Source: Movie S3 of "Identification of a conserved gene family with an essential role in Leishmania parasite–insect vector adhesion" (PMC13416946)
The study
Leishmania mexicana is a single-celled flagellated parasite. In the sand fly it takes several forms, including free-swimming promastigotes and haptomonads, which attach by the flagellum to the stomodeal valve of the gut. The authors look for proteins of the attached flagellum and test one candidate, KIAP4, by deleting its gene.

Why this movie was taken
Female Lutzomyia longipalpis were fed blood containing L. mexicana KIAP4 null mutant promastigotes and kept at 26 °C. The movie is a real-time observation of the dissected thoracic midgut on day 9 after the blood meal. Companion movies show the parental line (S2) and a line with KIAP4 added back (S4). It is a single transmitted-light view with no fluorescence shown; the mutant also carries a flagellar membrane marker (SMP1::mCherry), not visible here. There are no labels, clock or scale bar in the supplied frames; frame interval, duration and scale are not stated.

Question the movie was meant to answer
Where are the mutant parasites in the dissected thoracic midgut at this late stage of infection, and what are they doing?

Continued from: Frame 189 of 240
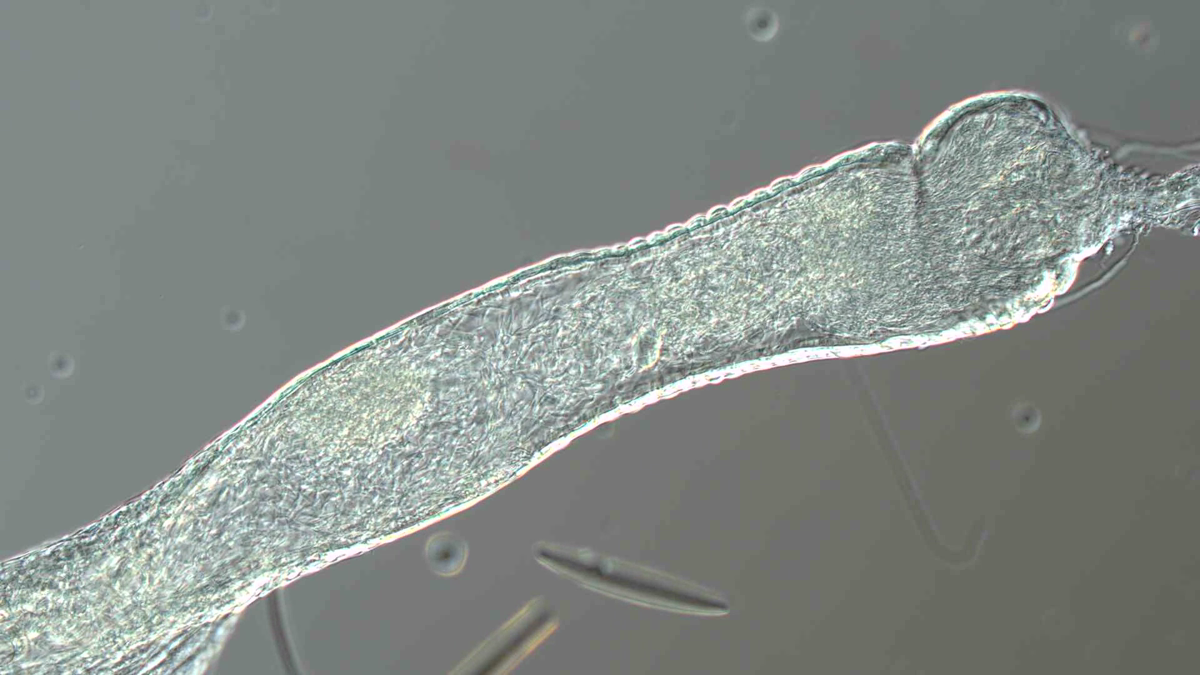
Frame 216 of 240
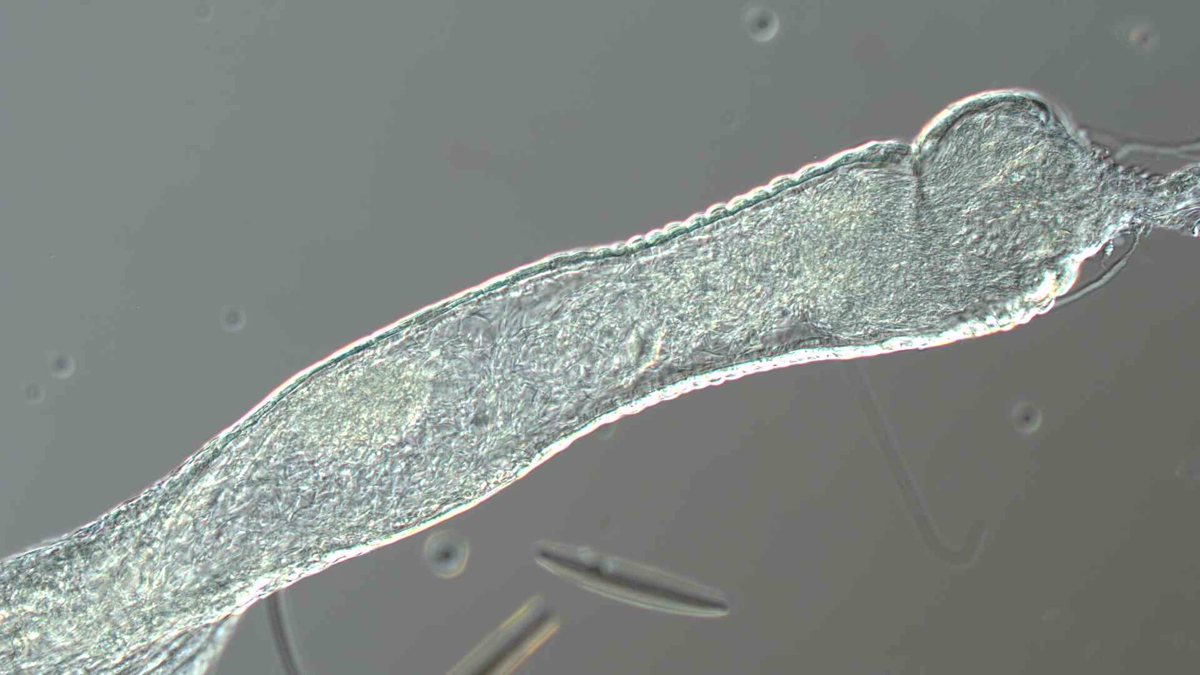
The mutant parasites go on agitating, and the gut widens faster than before: the walls move apart by 1 to 2% in this interval, at every level behind the constriction. No contraction wave accompanies it. The crowd behind the constriction still creeps toward the abdominal end, quickest beside the wall, so there is slow net movement within the lumen, probably passive at least in part.

The inclusion broadens again, as the edge facing the abdominal midgut moves that way and the other edge stays. It has now become clearly wider than at the beginning, so its surroundings are slowly pulling or making room for it, though a small focus change contributes.

The angled, roughly parallel bodies beside the wall are still at about the same site, with their individual positions redrawn. This order could reflect tethering to the epithelium, but a preferred packing there would look similar, and I cannot tell whether the same cells remain. Neither possibility bears on haptomonad attachment at the valve, which is still hidden.

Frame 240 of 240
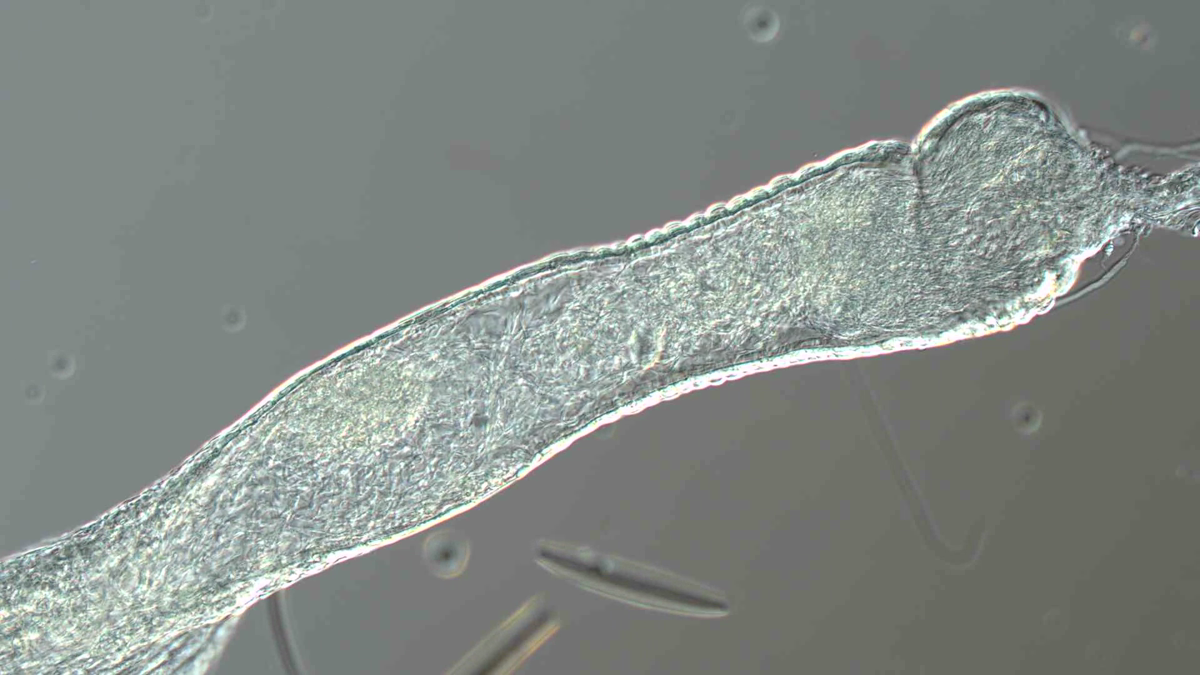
The mutant parasites are still agitating as the movie ends, and the gut is still packed. It is also wider: behind the constriction the tube has gained about 6 to 10% since the first frame, and the swelling about 2%. Over the same time the crowd just behind the constriction has crept toward the abdominal end by about a tenth of the gut's width, the patch by about half that. The inclusion keeps its broadened outline. Relaxation, flattening or swelling of the dissected gut could cause the widening, and no peristalsis was seen.

Parasites lacking KIAP4 can thus persist to day 9, reach the anterior thoracic midgut and move there. The stirring is liveliest from mid-gut to the constriction and fades within the swelling. In the companion movies, the parental and add-back crowds change much less from frame to frame, so this one gut fits freer movement without KIAP4. Nulls of KIAP1 to 3 reach the cardia without attaching to the valve and move more freely, with little secretory gel [PMC11322530]. The same defect is likely here but was not seen, because the valve surface was never resolved.

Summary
The sand fly's thoracic midgut is a muscle-sheathed epithelial tube leading to a swelling, probably the cardia, where the stomodeal valve should lie. In known infections, free promastigotes accumulate here while haptomonads anchor to the valve's cuticle by remodelled flagella. At day 9, slender bodies, taken to be the KIAP4-null parasites, pack the lumen from frame 1 to frame 240. The movie is real time, but its duration is not stated.

Two motions overlap. Fast local agitation, most likely flagellar beating, continues throughout, liveliest from mid-gut to the constriction and beside the walls, and almost absent in the anterior part of the swelling. The crowd also creeps toward the abdominal end, by about a tenth of the gut's width just behind the constriction and faster beside the wall. Both walls move steadily outward, so the tube behind the constriction ends about 6 to 10% wider, with no peristalsis. Relaxation, flattening or swelling of the dissected gut may cause this. An inclusion near the wall slowly shifts and broadens with its surroundings. Abrupt changes at frames 121 to 123 and 158 to 162 are refocusing.

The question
The movie answers partly. The mutants fill the thoracic midgut behind the constriction and keep moving there in every interval, although single cells and flagella could not be followed. The packed texture continues into the swelling, but its anterior part is almost still and could be tissue or immobile cells. KIAP4 therefore seems unnecessary for survival, forward spread or movement in this gut.

The companion movies add a contrast. Over ten frames the parental (S2) and add-back (S4) crowds mostly kept their fine pattern almost unchanged (correlation about 0.96 to 1), whereas the mutant lumen between the patch and the constriction fell to about 0.6 to 0.9. Add-back cells in a fluid gap were similarly lively, so the measure detects free movement. One gut per line, unstated frame rates and different views limit this. In nulls of KIAP1, KIAP2 and KIAP3, parasites reached the cardia without colonising the valve, moved more freely and made little secretory gel [PMC11322530]. This movie fits that picture but does not show whether any mutants are attached, because the valve surface is unresolved in every frame.

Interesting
First, the mutant crowd stays mobile where parental and add-back crowds look almost locked. Loss of attachment at the valve might reduce the gel that normally holds the parasites. Confidence is moderate for the difference and low for the cause. Rupturing guts of all three lines, staining gel and measuring motion at matched frame rates would test this.

Second, the contents creep abdomen-ward as the gut widens, while the front of the swelling stays still. The creep and widening are clear; whether the widening draws the crowd back or the parasites swim that way is a guess. Filming with immobilised parasites, or without a coverslip, would separate these.

Third, a fan of roughly parallel long bodies beside the wall, just anterior to the finer-textured patch, persists while its members reshuffle every few frames (frames 176 to 240). It could be cells loosely tethered to the epithelium or a preferred packing around a clear space. Confidence is low. The flagellar marker at high frame rate, with electron microscopy of this stretch of wall, would test this.

